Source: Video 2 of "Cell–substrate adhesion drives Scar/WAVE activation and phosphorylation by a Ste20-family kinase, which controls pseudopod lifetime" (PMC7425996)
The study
The authors study how the Scar/WAVE complex, a five-protein driver of actin protrusions such as pseudopods, is regulated and phosphorylated in Dictyostelium and mammalian cells. PIR121 is one of its subunits and carries a Rac-binding "A site".

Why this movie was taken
It compares Dictyostelium cells lacking their own Pir121 that express either normal Pir121-EGFP (left, "WT") or Pir121-EGFP with a mutated A site (right, "A Site"; K193D/R194D, made to stop Rac binding there). Green is Pir121-EGFP, marking the Scar complex. Red is Pak-CRIB-mRFPmars2, a marker of active Rac; overlap looks yellow. Cells migrate under agarose up a folate gradient; the gradient direction in the frame is not stated. Confocal microscopy, one frame every 2 s, 60 frames, printed clock 00:00 to 01:58 (min:s). A scale bar is drawn but its length is not given.

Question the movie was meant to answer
Where are the Scar complex and active Rac found in migrating cells with the normal or the mutated PIR121 A site?

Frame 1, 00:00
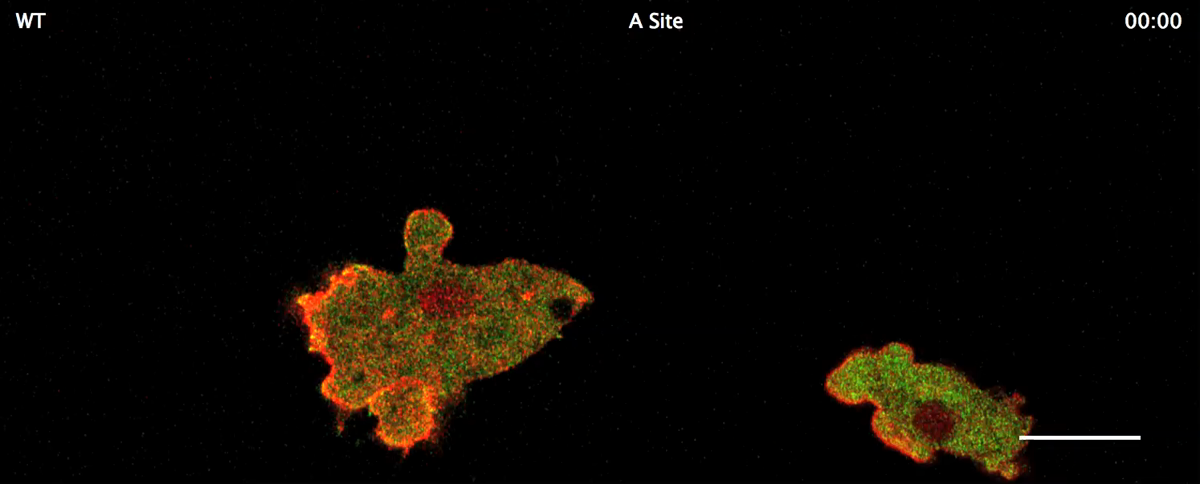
Each cell is a Dictyostelium amoeba squeezing under agarose, where chemotaxis toward folate depends on building actin protrusions. Normally, GTP-bound Rac at the membrane binds the resting Scar/WAVE complex through PIR121 and helps release its autoinhibition. Scar then activates Arp2/3, and branched actin pushes the pseudopod outward. The experiment asks whether the complex still reaches the edge when PIR121's A site cannot bind Rac, and whether Rac itself is still activated there.

The WT cell already looks polarised, with a broad, ragged margin opposite a tapered end that is probably its rear. The CRIB marker concentrates along that margin, reporting active Rac, and in the close-up small patches of Pir121 overlap it at the outermost rim. Most Pir121 remains cytosolic, as expected if only a small fraction of the complex is recruited at once. The A-site cell also carries active Rac around its rounded lobes, but its Pir121 looks diffuse, with no clear edge enrichment. So Rac activation does not seem to be what is missing, though one frame cannot exclude brief recruitment. The smooth lobes on both cells could be pressure-driven blebs or pseudopods; their growth should help tell. The CRIB signal filling each nucleus is probably unbound probe rather than active Rac.

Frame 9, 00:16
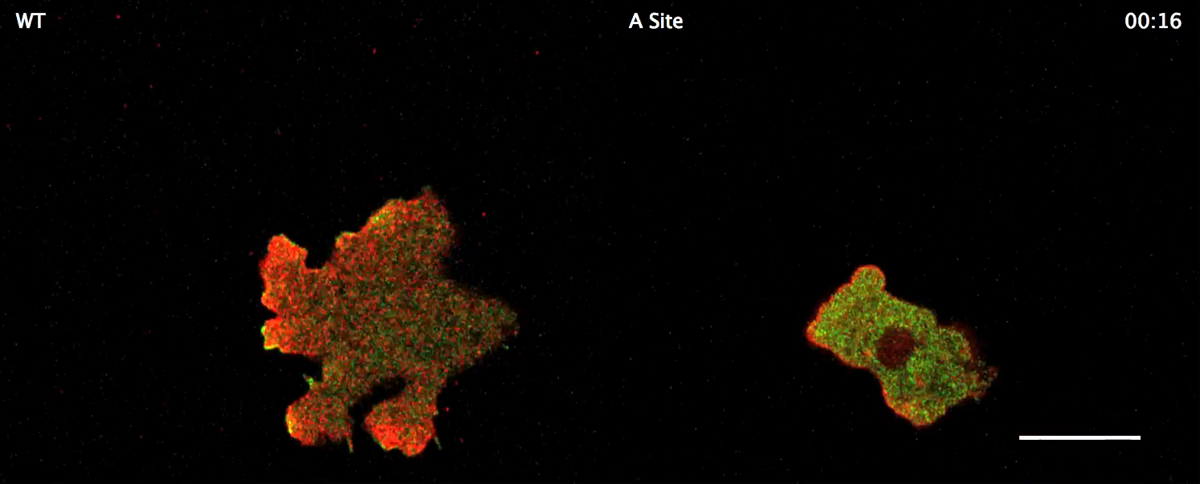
The WT cell is splitting its broad front into several separate pseudopods and drawing its tapered rear up behind them, which supports the polarity suggested earlier. Pir121 gathers as thin, short-lived arcs at the outermost edges: on the rounded side lobe by 00:02, across a lower pseudopod at 00:10, then at other tips by 00:14–00:16. Active Rac spreads over much more of each pseudopod, so it may permit Scar recruitment without alone setting where the complex accumulates. Part of that spread is probably basal membrane, because the WT nucleus leaves the focal plane after 00:10 while the A-site cell stays focused through its nucleus; the fair comparison is up to 00:10, and there too only the WT cell shows arcs.

The A-site cell also advances, retracting its ragged rear, but its smooth lobes keep a rim of active Rac without visible Pir121 arcs. One lobe swells within about 2 s and a new round bud appears by 00:16, suggesting pressure-driven blebbing in place of Scar-driven pseudopods. The WT side lobe may have begun as a bleb, but it broadens with Pir121 on its rim, suggesting Scar-driven growth.

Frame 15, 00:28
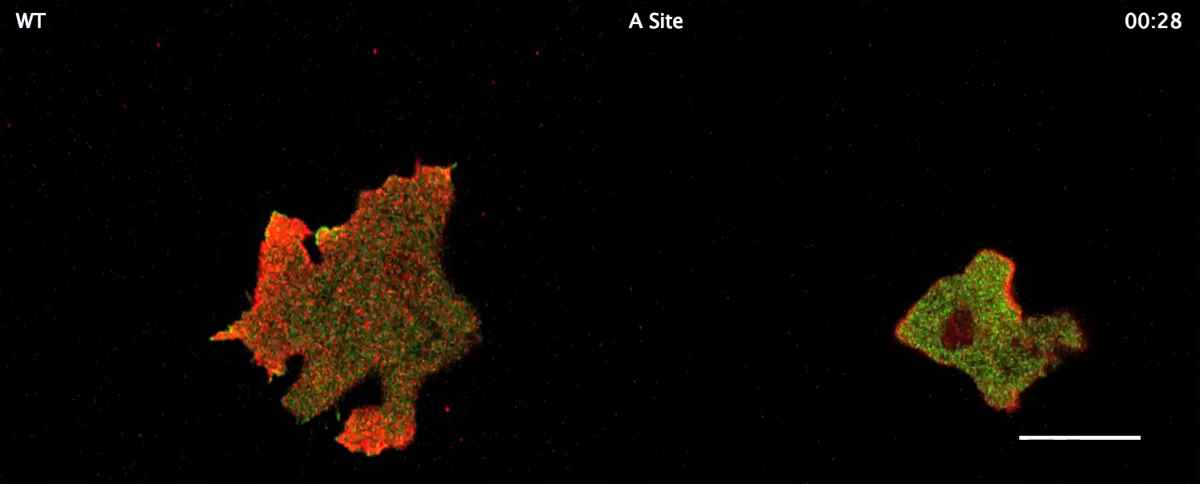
In the WT cell, Scar recruitment moves from pseudopod to pseudopod, and growth follows it. Pir121 lines the flat tip of the uppermost pseudopod at 00:18–00:20 as it advances, then fades as the tip narrows to a spiky remnant by 00:24. A leading projection also narrows to a spike, while a small knob between two pseudopods gains Pir121 at 00:26–00:28. The tapered rear keeps drawing in. The lowest lobe stays rich in active Rac without a lasting Pir121 arc and hardly extends, supporting the idea that Rac alone does not set where Scar accumulates.

In the A-site cell, the bud from 00:16 becomes a broad lobe within 2 s, fitting a pressure-driven bleb. Its rear-facing side then creeps outward as active Rac strengthens there, still with no distinct Pir121 arc, so Rac activation survives the mutation. The whole-cell sideways jump over 00:16–00:20 is probably a field shift, since shape and nucleus move together. The ragged end, earlier called a retracting rear, extends at 00:26–00:28, so this cell's polarity is uncertain.

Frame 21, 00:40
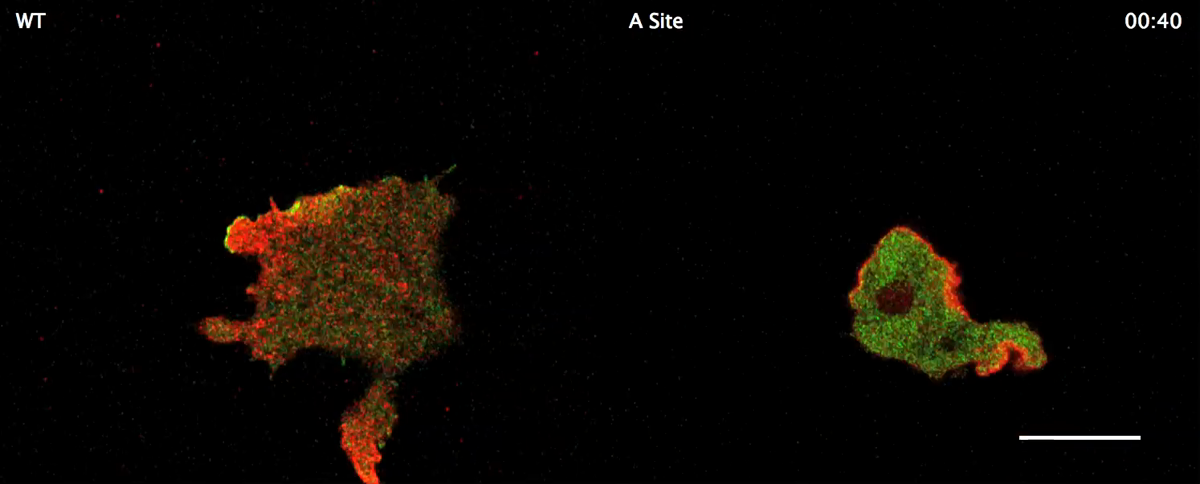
The WT cell keeps rebuilding its front by brief, local Scar recruitment. Pir121 lines the growing upper margin by 00:30 as the gap between two pseudopods fills in. It then appears on a small lobe budding from the neighbouring pseudopod at 00:36, and by 00:40 rims both that lobe and the advancing margin. One lower projection withdraws, leaving thin Pir121-EGFP-positive strands, probably retraction fibres. The Rac-rich lowest lobe, almost still until 00:28, now lengthens, with Pir121 at its narrowing tip from 00:30 to 00:36, so growth there resumes together with Scar rather than with Rac alone.

The A-site cell still protrudes, but without visible Pir121 arcs. A round bud appears at 00:32 and merges with its neighbour into a dome by 00:36, while another swells from the ragged end within 2 s, at 00:34. These bursts fit blebbing. Active Rac brightens along the dome's flank and the curled arm's concave edge, so the mutation seems to uncouple Scar recruitment from Rac activation. The concavity could be a macropinocytic cup, but no closure is visible.

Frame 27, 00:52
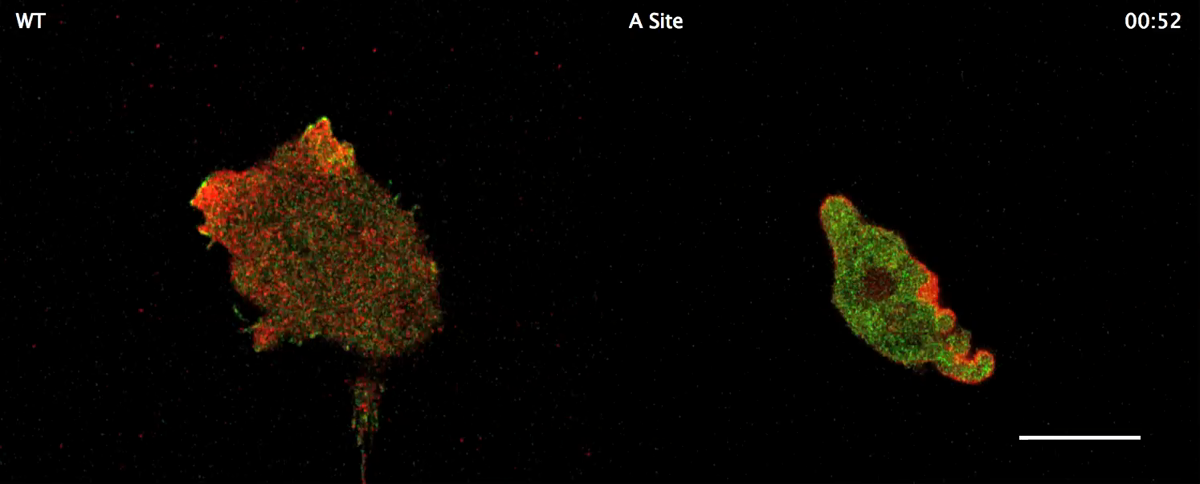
The WT cell replaces old protrusions by recruiting Scar at new sites. Pir121 spreads as an arc over the bulging upper margin until 00:44, then retreats toward the Rac-rich side lobe. By 00:46 a small bump forms beside that arc; Pir121 caps its tip at 00:48 and it grows into a pointed pseudopod by 00:52. Strong CRIB signal fills this pseudopod only late, so Scar recruitment does not need a large pool of active Rac beforehand, though a little Rac could be below detection. The lower-side projection withdraws, and the lowest lobe loses most CRIB signal as it shrinks to thin strands, probably abandoned to rear contraction.

The A-site cell keeps active Rac along its flank but still shows no clear Pir121 arc. A smooth finger shoots out between 00:50 and 00:52, and round buds appear along the flank, again fitting blebs. The arm's concavity folds into a Rac-lined cleft with no clear internal vesicle, so macropinocytosis remains unproven.

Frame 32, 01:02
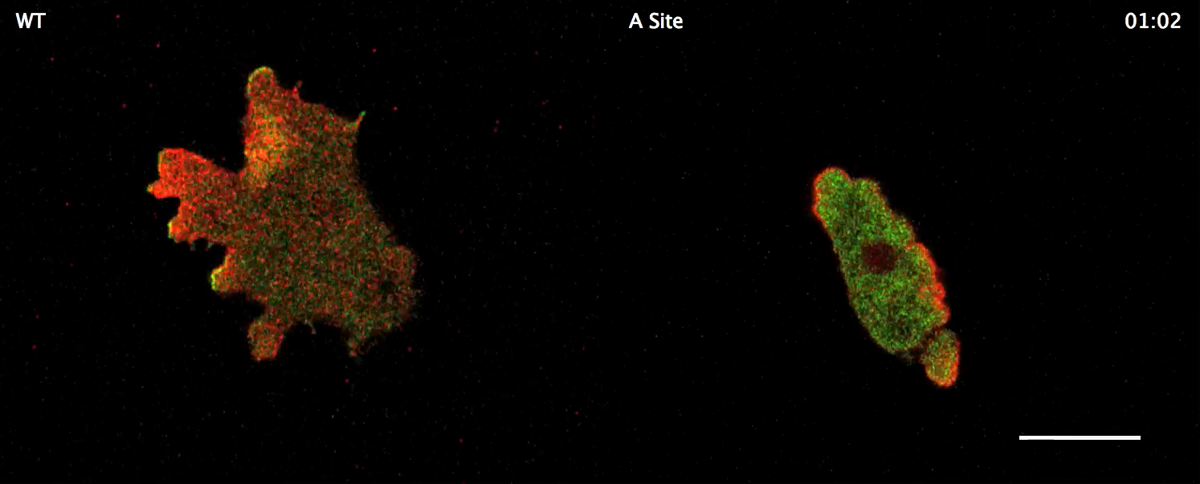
The WT cell now drives several pseudopods at once, each led by a thin Pir121 cap. The side lobe carries its strongest Pir121 arc from 00:54 to 01:00 while it extends and splits, and the arc thins by 01:02. The upper pseudopod broadens under a Pir121 rim, which shrinks to one corner, and growth continues there as a narrow lobe. A new flank bump is already rich in Pir121 at 00:56, with little CRIB signal, and keeps a bright cap as it extends, again suggesting that recruitment needs little detectable Rac. Both markers also brighten behind the upper pseudopod by 01:02, perhaps at basal membrane or in thicker cytoplasm. The rear strands disappear.

The A-site cell's finger inflates into a broad, smooth lobe by 00:58, then merges with the body. Active Rac rims this lobe and the flank, still without clear Pir121 arcs. The trailing arm rounds into a bulb on a narrow neck, probably squeezed by cortical contraction.

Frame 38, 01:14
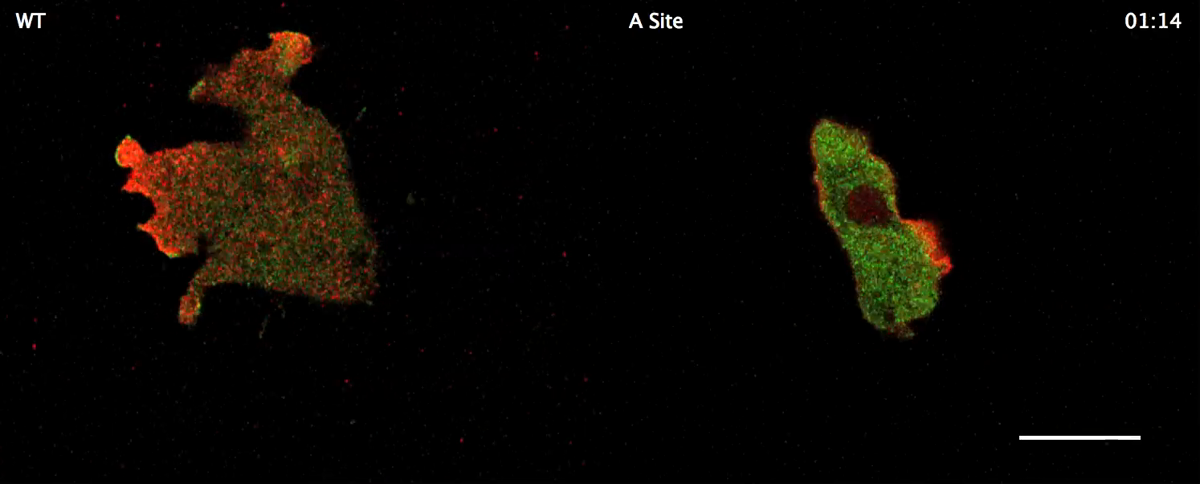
The WT cell recruits Scar at competing pseudopod tips while its rear contracts. Pir121 caps the upper pseudopod, concentrates at its leading corner by 01:08, then also marks its side at 01:10; both sites grow, forking the pseudopod. The flank bump narrows into a curved finger, its Pir121 cap travelling at the tip as it lengthens until 01:12, then fading by 01:14. The Rac-rich side lobe, already split in two, advances under small Pir121 arcs on both parts. The rounded knob left from the old lower-side projection withdraws, leaving a strand. The brightening behind the upper pseudopod spreads, breaks into separate patches by 01:06, and vanishes by 01:10. This movement makes a travelling Scar/Rac wave on the basal membrane likelier than thick cytoplasm.

The A-site cell's polarity is now clearer: its nucleus and upper end advance steadily while the trailing bulb is absorbed. A smooth dome swells at that end within 2 s, at 01:04, again resembling a bleb. Active Rac concentrates in a flank wedge that has no clear Pir121 arc and barely extends as the body slides past, so Rac activity there is not producing visible Scar accumulation or sustained growth.

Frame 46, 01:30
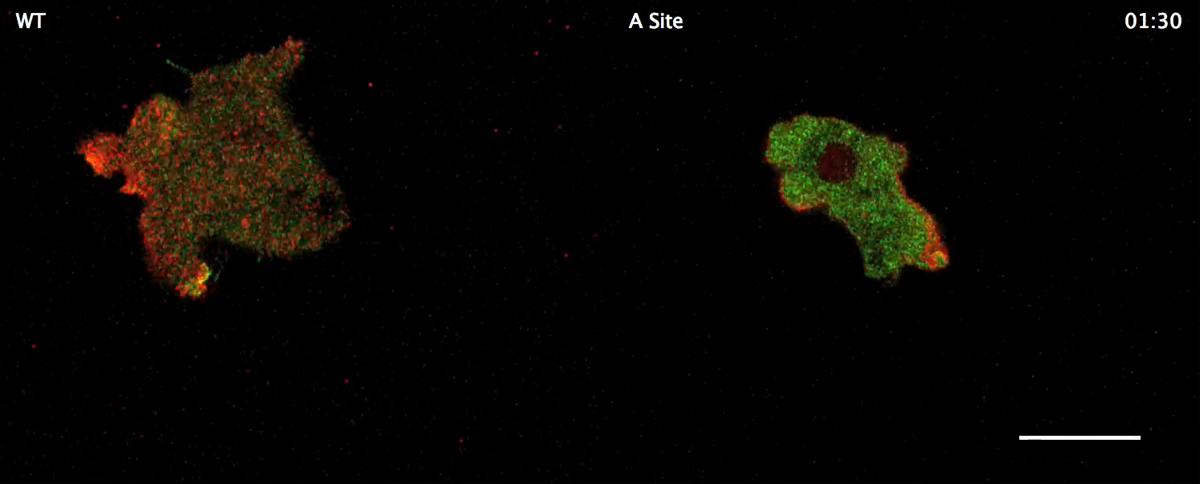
The WT cell keeps remodelling its front by moving Scar to new sites. Pir121 brightly caps one branch of the forked upper pseudopod at 01:16, but by 01:20 it has left and the branch collapses, ending as a thin strand, probably a retraction fibre. A Pir121-rich bulge then rises in the cleft beside the side lobe and fills it by 01:24, with a patch of both markers behind it at 01:22, resembling the earlier basal wave. Its Pir121 fades by 01:28, though the lobe still swells slightly. The side lobe's knob loses its Pir121 cap after about 01:20 yet stays rich in active Rac, and to 01:28 it gains ground more slowly than when it was capped, moving at about the pace of the body. On the side lobe's lower part, Pir121 appears from 01:22 where it faces the flank finger, and becomes an arc as this part extends and the finger, now without its cap, withdraws.

The A-site cell's front broadens with small buds, and a Rac-rimmed lobe appears within 2 s at 01:30, fitting blebbing. The flank wedge is carried to the rear still Rac-rich, so active Rac does not mark this cell's front alone. A faint Pir121 spot there at 01:30 may be cytoplasm or brief recruitment.

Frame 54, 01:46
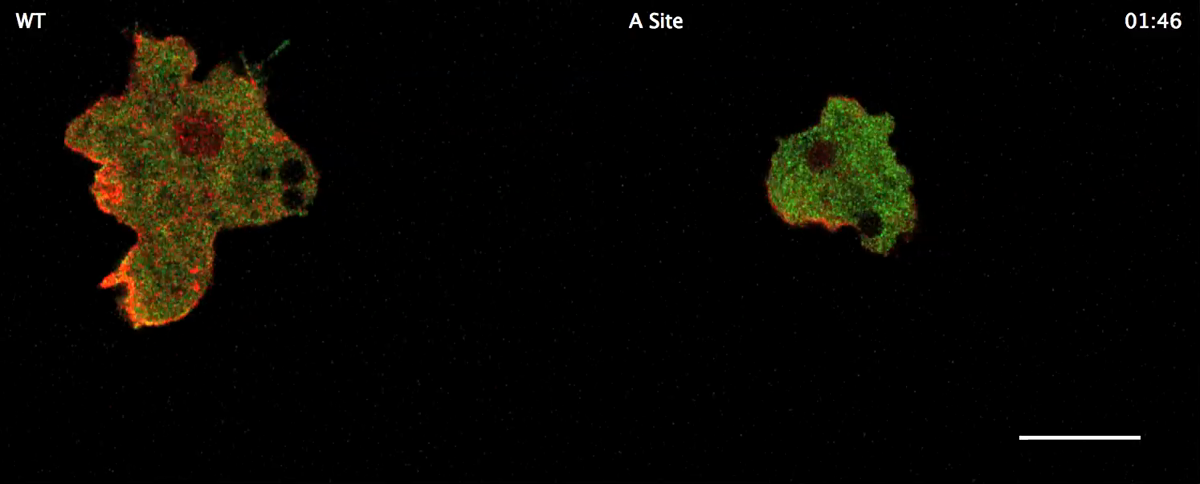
The WT cell turns the lower part of its side lobe into a major pseudopod. From the Pir121 arc at 01:30–01:32, the lobe swells by 01:36 and keeps extending, with active Rac around its rim and Pir121 shifting between its tip and sides. A narrow pseudopod also emerges from the upper margin, carries Pir121 at its corners by 01:40, then broadens. The Rac-rich knob pushes forward until 01:36, then shrinks as a new lobe swells at its base and takes its place by 01:44; a smaller Rac-rich projection remains between that lobe and the lowest pseudopod. The former upper pseudopod withdraws to thin strands. The nucleus returns to focus at 01:34, so the sharper Rac rims and fainter Pir121 arcs partly reflect a higher plane.

The A-site cell absorbs its trailing end and Rac-rich wedge. The wedge's faint Pir121 spot does not develop into an arc. A smooth bud appears at the upper end by 01:34 and enlarges to 01:38, and smaller ones follow, again fitting blebs, while active Rac lines the lower flank without distinct Pir121 recruitment. The rounded vacuole at its rear may be contractile or macropinocytic.

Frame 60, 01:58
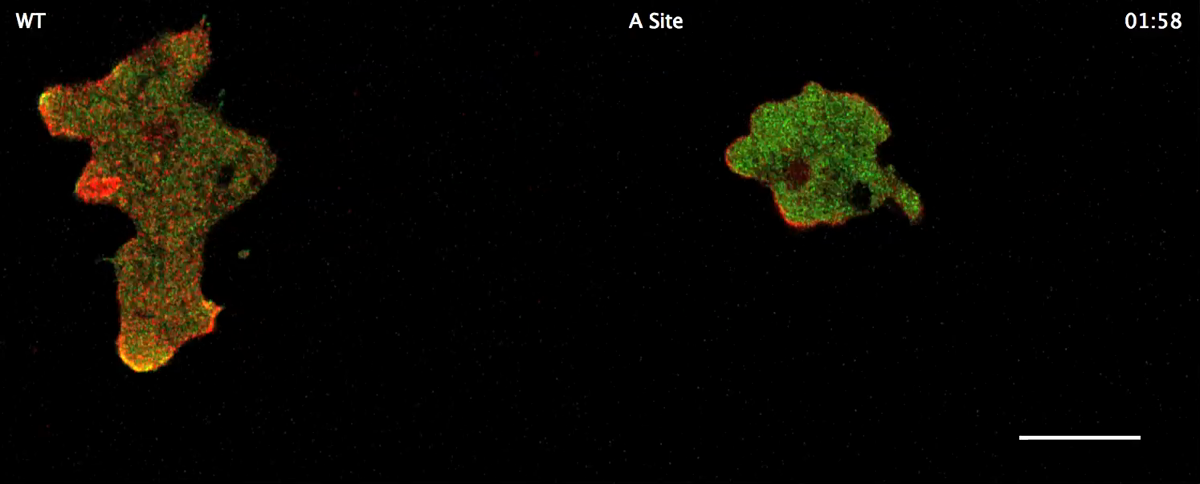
The WT cell keeps pairing Scar recruitment with pseudopod growth. The lowest pseudopod lengthens under a shifting Pir121 cap, and a side bump appears at 01:54 already carrying Pir121, then sharpens as Rac signal rises. Above, Pir121 at the upper pseudopod's corner precedes its extension, and a new lobe ends with a Pir121-capped tip. The small Rac-rich projection between the upper lobe and the lowest pseudopod holds no lasting Pir121 cap and only creeps forward, more slowly than the body. The dimming around 01:52 is probably a focal drop toward the basal surface; there, a patch of both markers lights the neck at 01:52–01:54 and disperses by 01:56, supporting basal waves.

In the A-site cell, a smooth lobe appears within 2 s at 01:50, merges with the upper lobe into a dome by 01:56, and another bud follows at 01:58, while the rear narrows into a tail. Active Rac rims these lobes without Pir121 arcs. In this pair of cells, the A site therefore appears necessary for visible Scar recruitment, but not for Rac activation or bleb-like movement.

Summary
Dictyostelium advances by building actin pseudopods. From other work, active Rac binding at PIR121's A site drives activation of Scar/WAVE [PMC9481577], and Scar then drives Arp2/3 to branch actin at the membrane. The WT cell kept recruiting Pir121 as thin, brief arcs at growing edges: across a lower pseudopod by 00:10, on a small knob at 00:28, on several tips at 00:54–01:02, and on the long lowest pseudopod at 01:58. Tips that lost their arc often slowed or withdrew, as one branch did at 01:16–01:20. Active Rac covered broader regions, partly because basal membrane was in focus from 00:12 to 01:32. The A-site cell also moved (about 1.4 scale-bar lengths from 00:42 to 01:58, against 1.8 for WT) and kept Rac-rich rims, but its Pir121 stayed diffuse. Its smooth lobes appeared or swelled within about 2 s (00:34, 00:50–00:52, 01:04, 01:50), so it probably moved largely by pressure-driven blebbing. Scar-null cells elsewhere also bleb more, keeping a few WASP-driven pseudopods [PMC5800805]; with no WASP or actin marker, such pseudopods cannot be excluded here.

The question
In the WT cell, Scar complex concentrates in narrow arcs at the outermost edge of pseudopods, over a large cytosolic pool, while active Rac occupies the same edges and much of the lobes behind them (00:28, 01:02, 01:58). In the A-site cell, active Rac still lines lobes and flank, but Pir121 forms no clear arcs at any time; the faint spot at 01:30 is ambiguous. Focal height limits the comparison: the mutant was always imaged through its nucleus, whereas the strongest WT arcs lie near the substratum. With both nuclei in focus the WT arcs are weaker, yet present at 00:10 and 01:58, where the mutant has none. The movie thus answers for these two cells. It shows one cell per genotype, and weak or basal recruitment could be missed in the mutant. It cannot show that lost Rac binding, rather than poor complex assembly, is the cause, though the same mutation elsewhere left both Scar and Arp2/3 inactive in pseudopod assays [PMC8700165].

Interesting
1. Active Rac and Scar separate even in the WT cell. While focus lay near the substratum, edge in the Rac-richest fifth advanced about five times as far in the next 2 s where Pir121 was high as where it was low; Rac marked the broad front, Scar its fastest parts. New bumps at 00:50 and 00:56 were rich in Pir121 while CRIB was only slightly raised. Rac may permit recruitment while another input places it. Moderate confidence: CRIB may miss low Rac, and Pir121-rich edges were often already advancing, so order is unresolved. Test by local optogenetic Rac activation, or edge cross-correlation at faster frame rates.

2. Patches of both markers appear well behind the WT edge and disperse within seconds (00:44, 01:02–01:10, 01:22, 01:52–01:54), perhaps basal Scar/Rac waves. Moderate confidence for those that move at steady focus (01:02–01:10), lower for the last, when focus shifts. Test by TIRF with an F-actin marker and a volume marker.

3. The A-site cell keeps active Rac on a flank wedge carried rearward (01:02–01:30). Scar-built actin may normally help confine or turn over Rac; alternatively WASP, which keeps active Rac out of the rear in other work [PMC6926487], may be diverted. Low confidence, from one cell. Test by quantifying Rac polarity in many mutant, WASP-null and Arp2/3-inhibited cells; myosin II inhibition, with cortical actin imaging, would test whether the lobes are blebs.

